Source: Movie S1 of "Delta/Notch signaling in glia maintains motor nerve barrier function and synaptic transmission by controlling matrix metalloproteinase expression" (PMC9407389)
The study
The authors use cell type-specific RNAi in third-instar Drosophila larvae to ask what Delta/Notch signalling does in subperineurial glia, the glial layer whose septate junctions seal peripheral motor nerves. One role of this barrier is to isolate axons from the high potassium of larval hemolymph.

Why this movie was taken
It is the control in a test of muscle contraction. The larva is moody-GAL4/UAS-mCherry RNAi: the subperineurial glial driver expresses a control RNAi against mCherry, so Delta is not targeted. The larva was dissected in low-potassium HL3 saline, which was then immediately replaced with high-potassium HL3. Single greyscale view of the whole dissected larva; no fluorescent marker is described. Time lapse at about 2.3 frames per second for 2 min (332 frames in the file). No clock or scale bar is visible; scale not given.

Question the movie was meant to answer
How do the body-wall muscles of a control larva move over time in high-potassium saline?

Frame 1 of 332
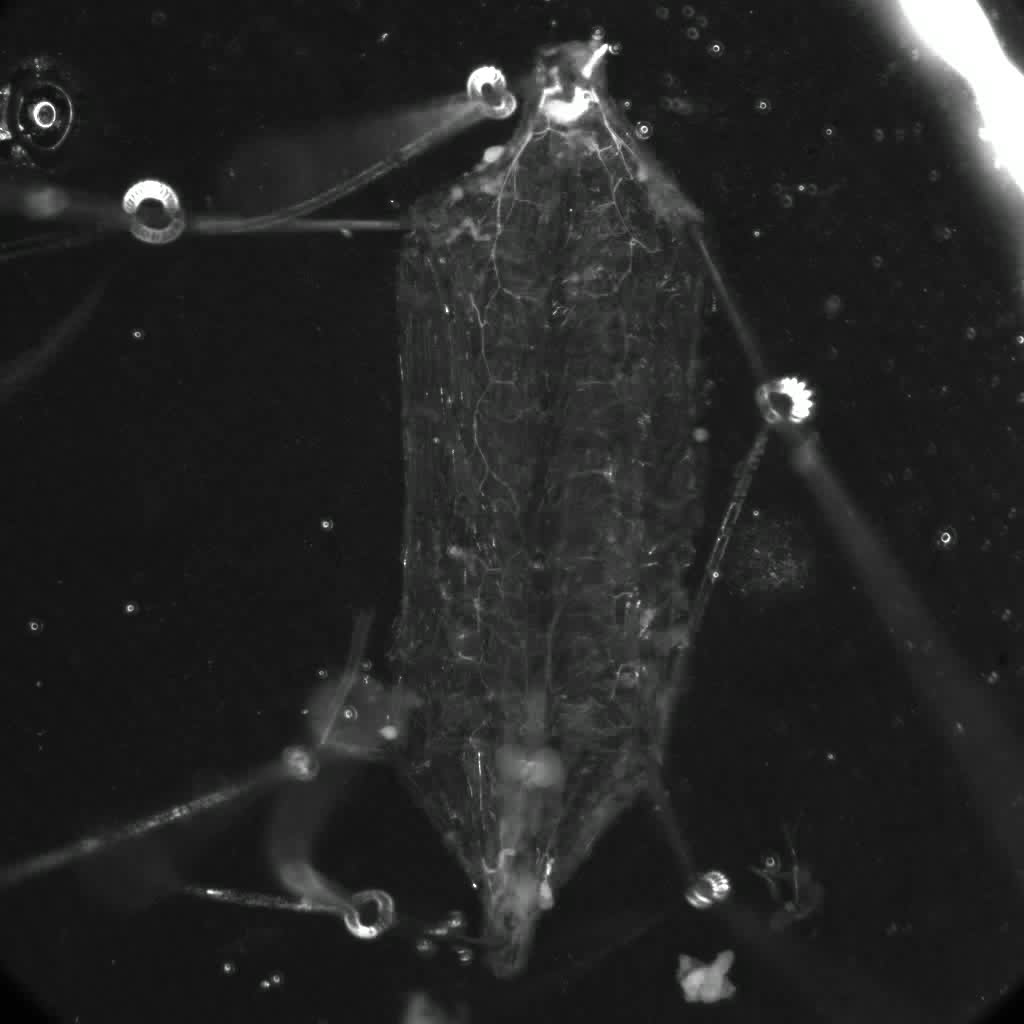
This is a third-instar larva opened into a fillet, its sheet of body-wall muscle exposed to the bath. The muscles repeat segment by segment and are driven by glutamatergic motor neurons, whose axons run from the ventral nerve cord through peripheral nerves. In a crawling larva, patterned motor output sends contraction from segment to segment. Subperineurial glia wrap each nerve and seal it with septate junctions, keeping potassium away from the axons. If potassium leaks in, axons depolarise: they may first fire excessively, then fall silent as sodium channels inactivate. Movement in high-potassium saline is therefore an indirect readout of the seal. In this control Delta is not targeted, so the barrier should be intact. The muscle fibres have no such sheath, so potassium can also act on them directly.

The body wall is now held long and flat by the pins, its edges nearly straight along the trunk, with no obvious local bunching. A single frame cannot separate relaxation from pin tension or show whether contraction has begun. Branching air-filled tracheae scatter light and give landmarks for tracking the wall. The paired pale lobes near the tapered end are probably the brain, suggesting that the CNS remains in place; the glial barrier itself is not visible.

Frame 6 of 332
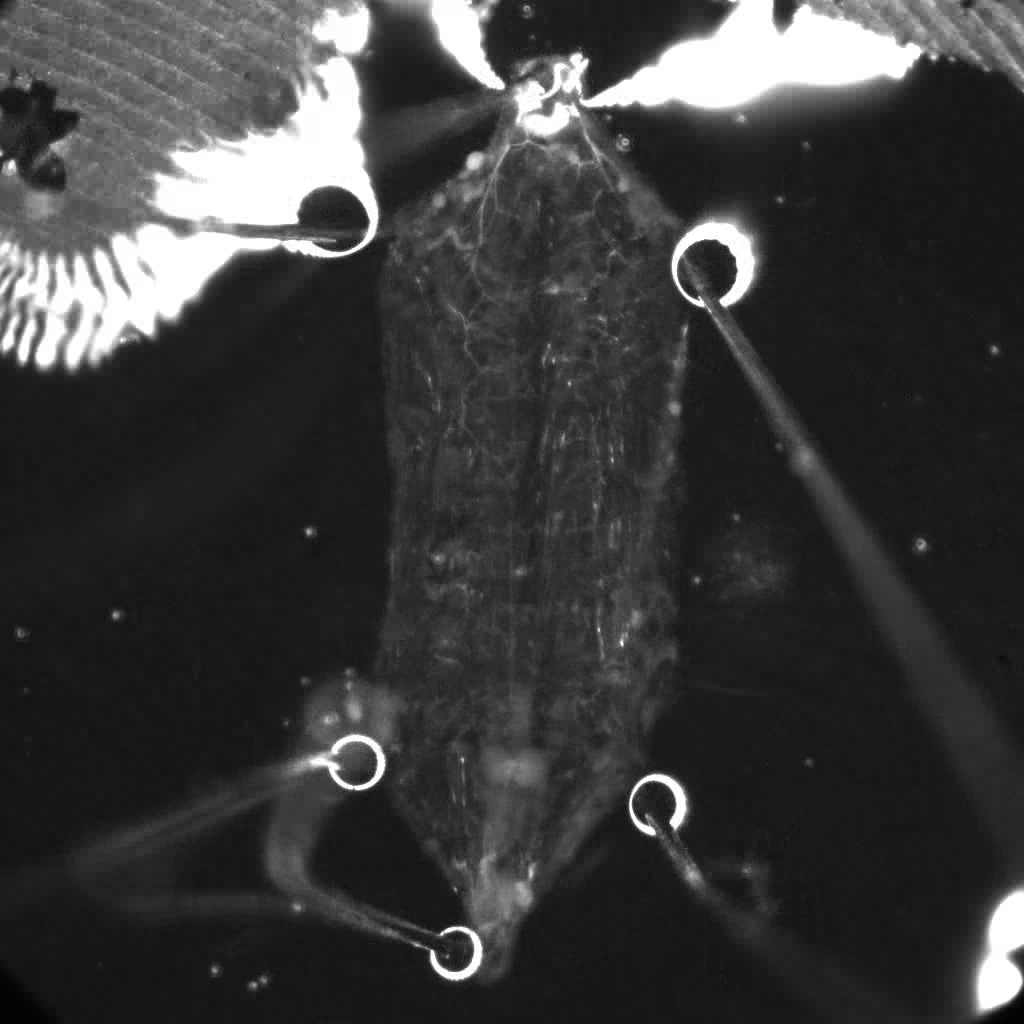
The body-wall muscles of this larva are already active before any high-potassium challenge. In the first second, while the bath is still and specks outside the larva do not move, the wall on one side of the mid-trunk slides tailward by about 2% of the trunk's length. The pale nodule on that margin goes with it, tracheae there change from crosswise to lengthwise paths, and the opposite side moves only about a third as far. Longitudinal muscles in the tail half of that side have therefore probably shortened. The brain and both pinned ends hardly move, so trunk length says little about contraction here.

This one-sided twitch fits spontaneous motor-neuron output: isolated larval CNSs also produce left-right asymmetric bursts, besides forward and backward waves (PMC4637366). It shows that nerve and muscle work in the opening low-potassium saline.

From the fourth frame on, the saline appears to be being drawn off: the rings where fluid meets the pins slide toward the tissue and the whole preparation shifts sideways, so refraction and drag then blur any muscle movement. The glial barrier has not yet been tested; that begins once high-potassium saline arrives.

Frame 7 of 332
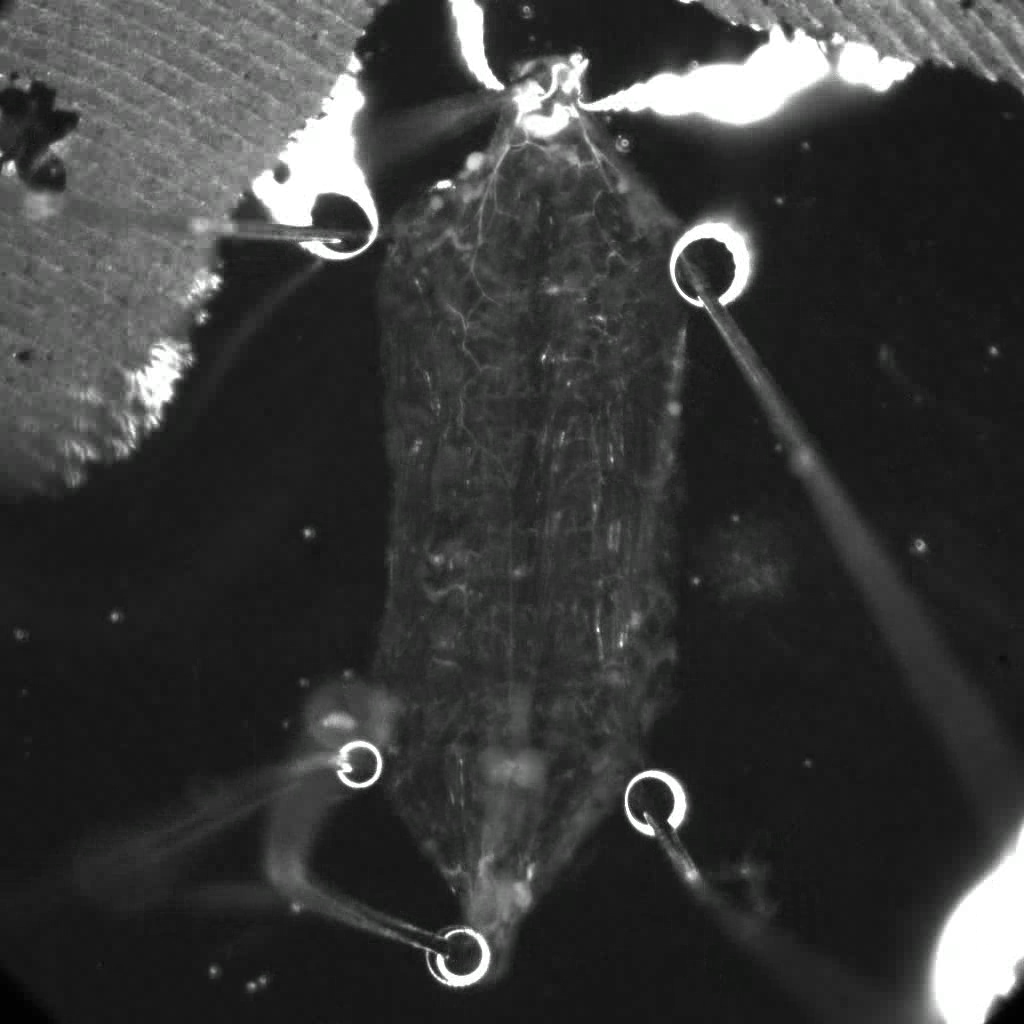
The body-wall muscles show no clear contraction over this interval of about 0.4 s. The brain lobes, the branching tracheae and both ends of the fillet keep nearly the same spacing, and no segment visibly bunches. The large change lies outside the larva, where the liquid surface is reshaped beside the pins. A small glint that appears at the margin near the wide end of the fillet fits a thinner or tilted fluid film there better than muscle movement.

The solution exchange therefore still seems to be under way, and the frames cannot show how much potassium, if any, has reached the tissue. If high potassium were already depolarising the muscle fibres directly, sustained shortening would be expected, with or without an intact nerve barrier, and none is visible yet. Less than half a second is also too short to judge rhythmic motor output, so this stillness says little about the glial seal.

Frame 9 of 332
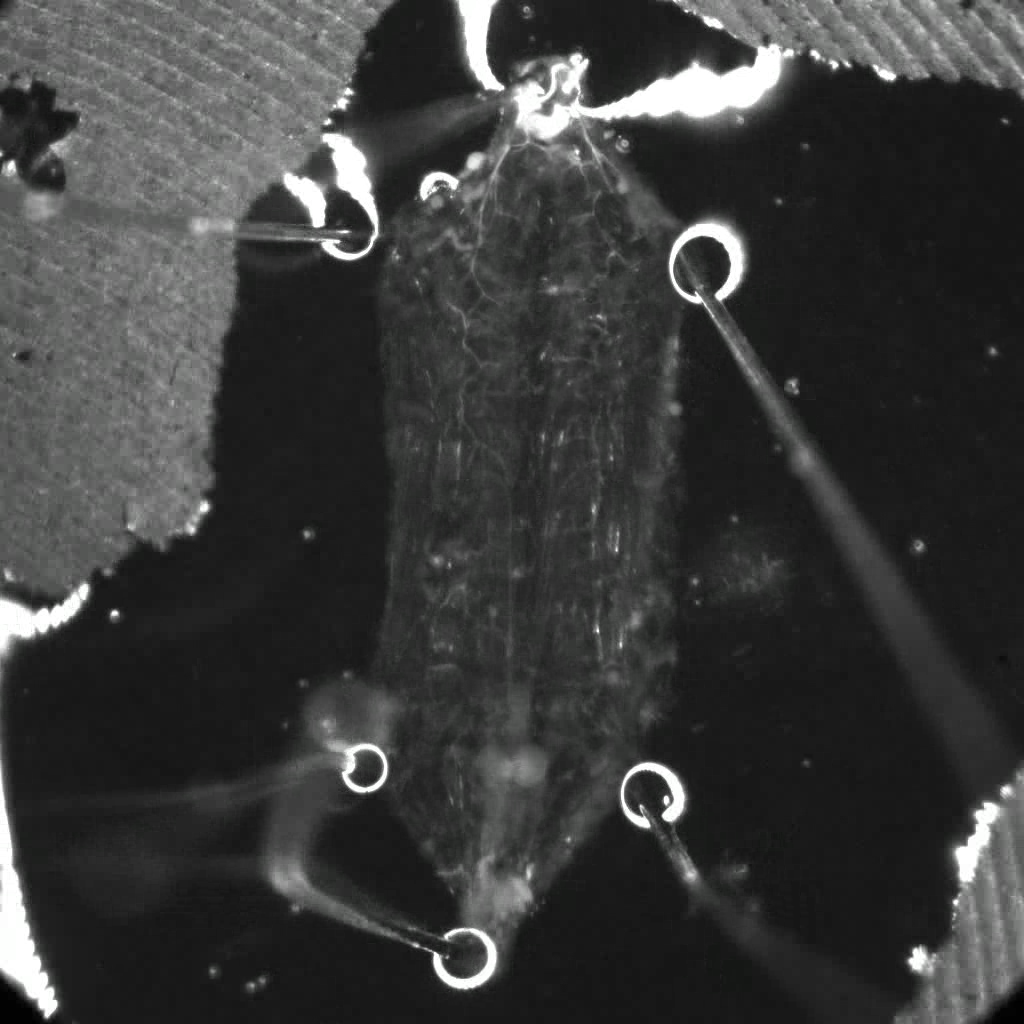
The body-wall muscles show no clear contraction over this second or so. The brain lobes, the tracheal branches and both ends of the fillet keep nearly the same spacing, and the middle wall drifts only slightly on one side. Bright streaks along the longitudinal muscles in mid-trunk shift, but the wall does not move with them, so a changing fluid surface explains this better than fibre shortening. Since a one-sided twitch occurred before the bath was drained, low-potassium saline does not itself silence the muscles; this is more likely a pause between bursts.

Fluid continues to retreat around the larva, and the glint at the margin near the posterior end has opened into a meniscus-like ring, supporting the thin-film reading. Probably only a thin layer of old saline now covers the muscle. If so, incoming high-potassium saline would be little diluted, and the muscle fibres, which lack a glial sheath, could feel the potassium rise quickly. The axons should be reached more slowly if the glial seal holds, but nothing here tests that yet.

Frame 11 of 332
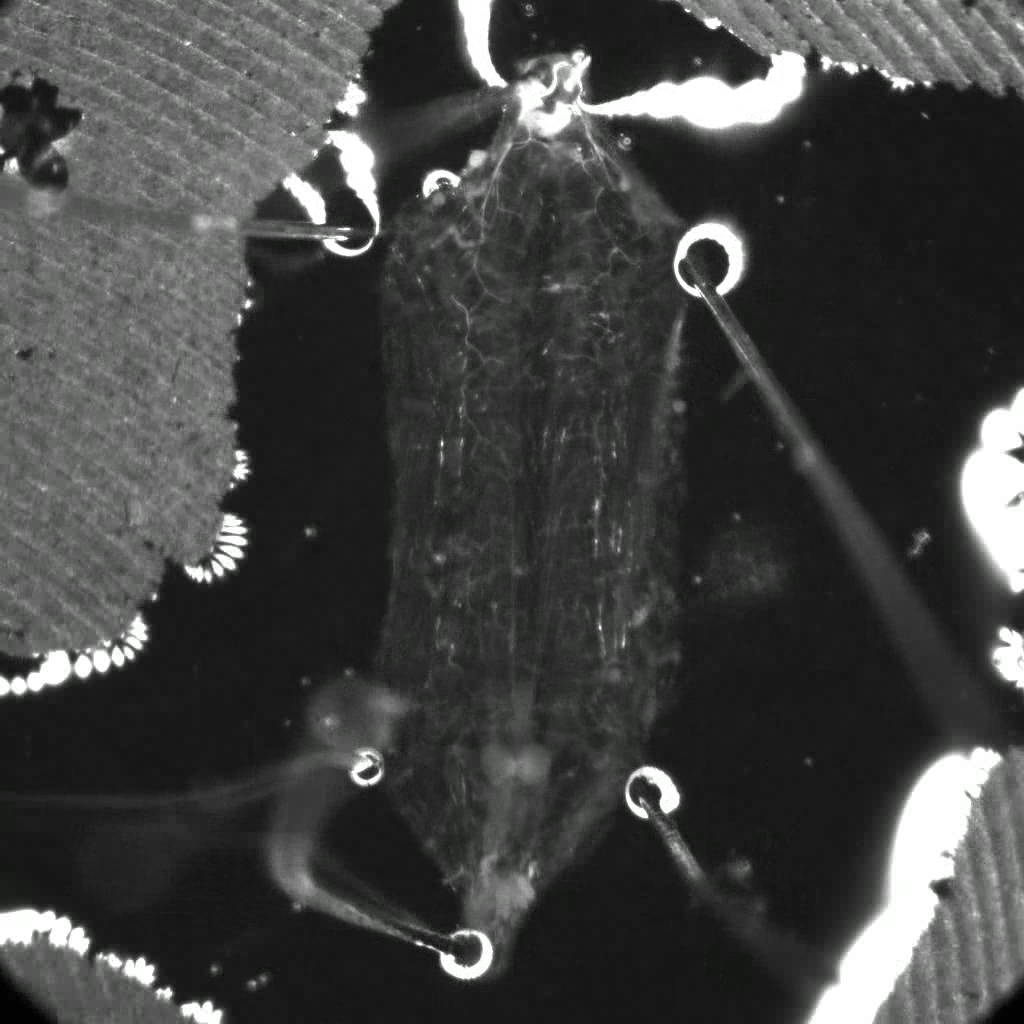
The body-wall muscles still do not shorten, even though the bath around them is now moving abruptly. The brain lobes keep their distance from both ends of the fillet, the tracheal branches hold their spacing, and no segment bunches. The whole wall shifts only slightly to one side, and the margin below one posterior pin bends a little. Fluid drag or refraction accounts for that at least as well as muscle force.

In the last 0.4 s or so, broad new glints appear on the fluid surface beside the larva, and the menisci around some pins shrink. This could be the first high-potassium saline arriving or the last old saline leaving; the frames cannot decide. If it is the former, the unsheathed muscle fibres would probably depolarise first, but potassium must still mix and diffuse to them, and calcium entry and force must follow. Stillness now is therefore compatible with either case and does not yet test the glial seal.

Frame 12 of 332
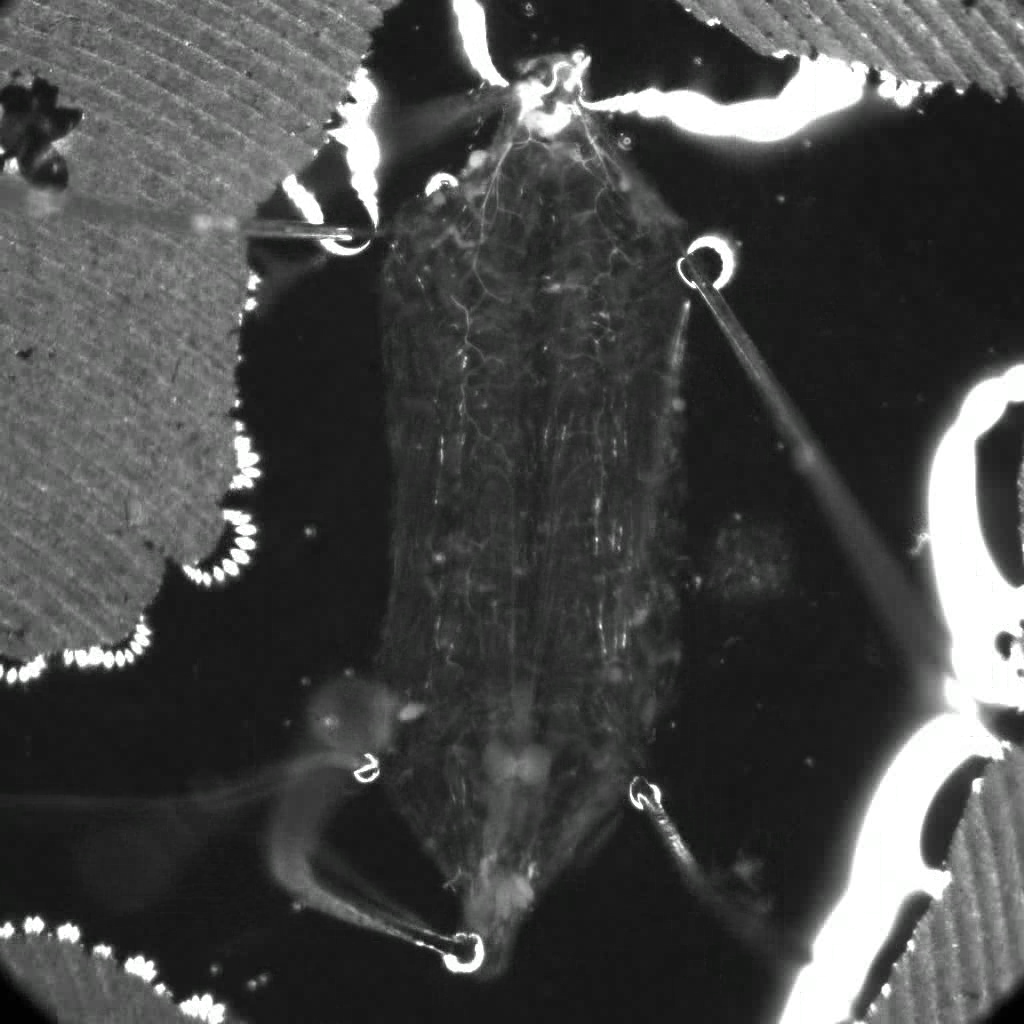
The body-wall muscles remain at about the same length, with no visible contraction over this interval of roughly 0.4 s. The brain lobes, the tracheal branches and both ends of the fillet hold their positions, and no segment bunches, while the fluid surface beside the larva changes strongly and the menisci around several pins shrink further. A small pale piece of tissue stands out more clearly at the margin near an anterior pin, but the adjoining wall does not shorten, so moving fluid or a loose flap is the likelier cause.

This stillness adds one useful point. Stretch- and touch-sensitive neurons in the larval body wall can drive motor reflexes through the CNS, yet the disturbed bath evokes no obvious reflex here. Fluid motion alone has therefore not yet produced a movement that could be mistaken for a potassium response, although small twitches or a delayed reflex remain possible. Whether high potassium has reached the tissue is still uncertain.

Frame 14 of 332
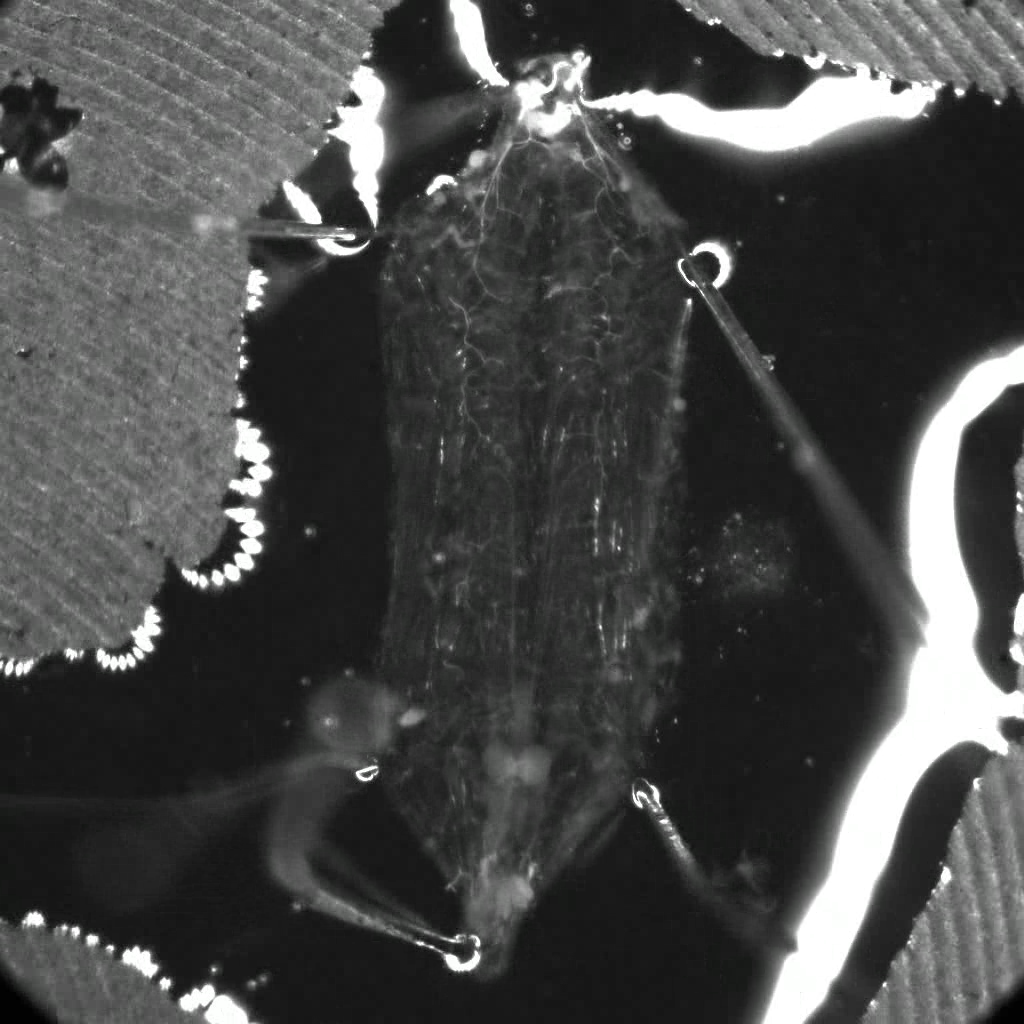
The body-wall muscles hold their length for roughly another 0.9 s: the brain lobes, tracheal branches and both ends of the fillet keep their spacing, and no segment bunches. The reflections beside the larva keep spreading inward and a few small menisci flatten, so the bath surface is still settling. This does not reveal which saline now covers the muscle.

Apart from the one-sided twitch in the first second, no wave of contraction has been seen in nearly 6 s. An intact larva crawling at about one stride per second would have sent several waves along the trunk by now. Their absence need not mean silent or damaged motor circuits: fictive waves in the isolated larval CNS are about ten times slower than crawling waves, and the CNS is inactive for about a quarter of the time (PMC4637366). The high magnesium of standard HL3 probably damps synaptic transmission too, and pin tension could hide weak contractions. There is still no sign of direct potassium-driven shortening of the muscle fibres, and the glial seal remains untested.

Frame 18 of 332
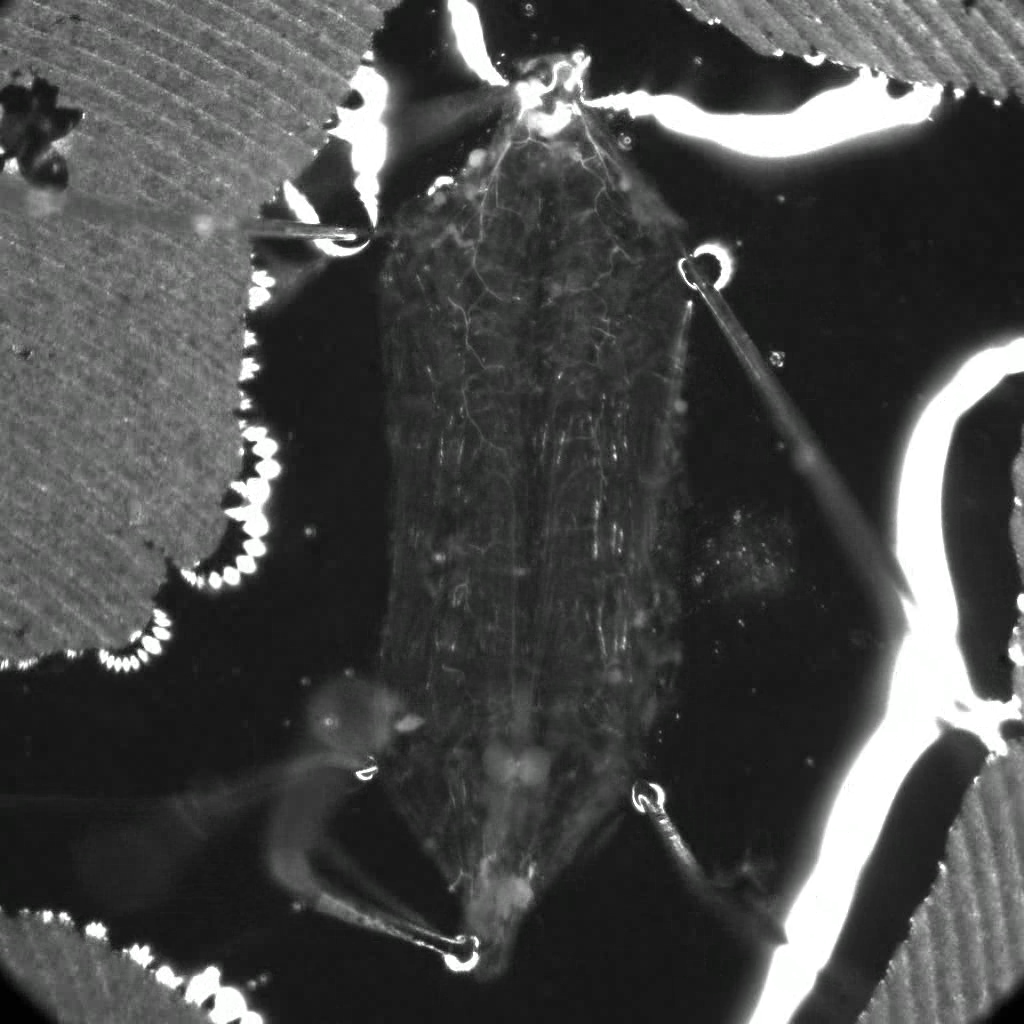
The body-wall muscles hold nearly the same length for about another 1.7 s. The brain lobes, the main tracheal branches and both ends of the fillet keep their positions, the lateral edges do not draw in, and no segment bunches; at most the middle wall creeps very slightly headward on both sides. The bath surface now drifts slowly, and the meniscus at one anterior pin widens again while the adjoining wall stays put, so this is fluid movement rather than muscle force.

The continued quiet makes an immediate, large potassium contracture less likely, but does not rule out a delayed one. If high-potassium saline began arriving around frame 11, the muscles have had roughly 3 s to respond. Potassium needs a few seconds to diffuse through even 0.1 mm of unstirred fluid, and the fibres must then depolarise enough to open calcium channels and build force. The frames still cannot show which saline covers the tissue, so neither muscle sensitivity nor the glial seal can yet be judged.

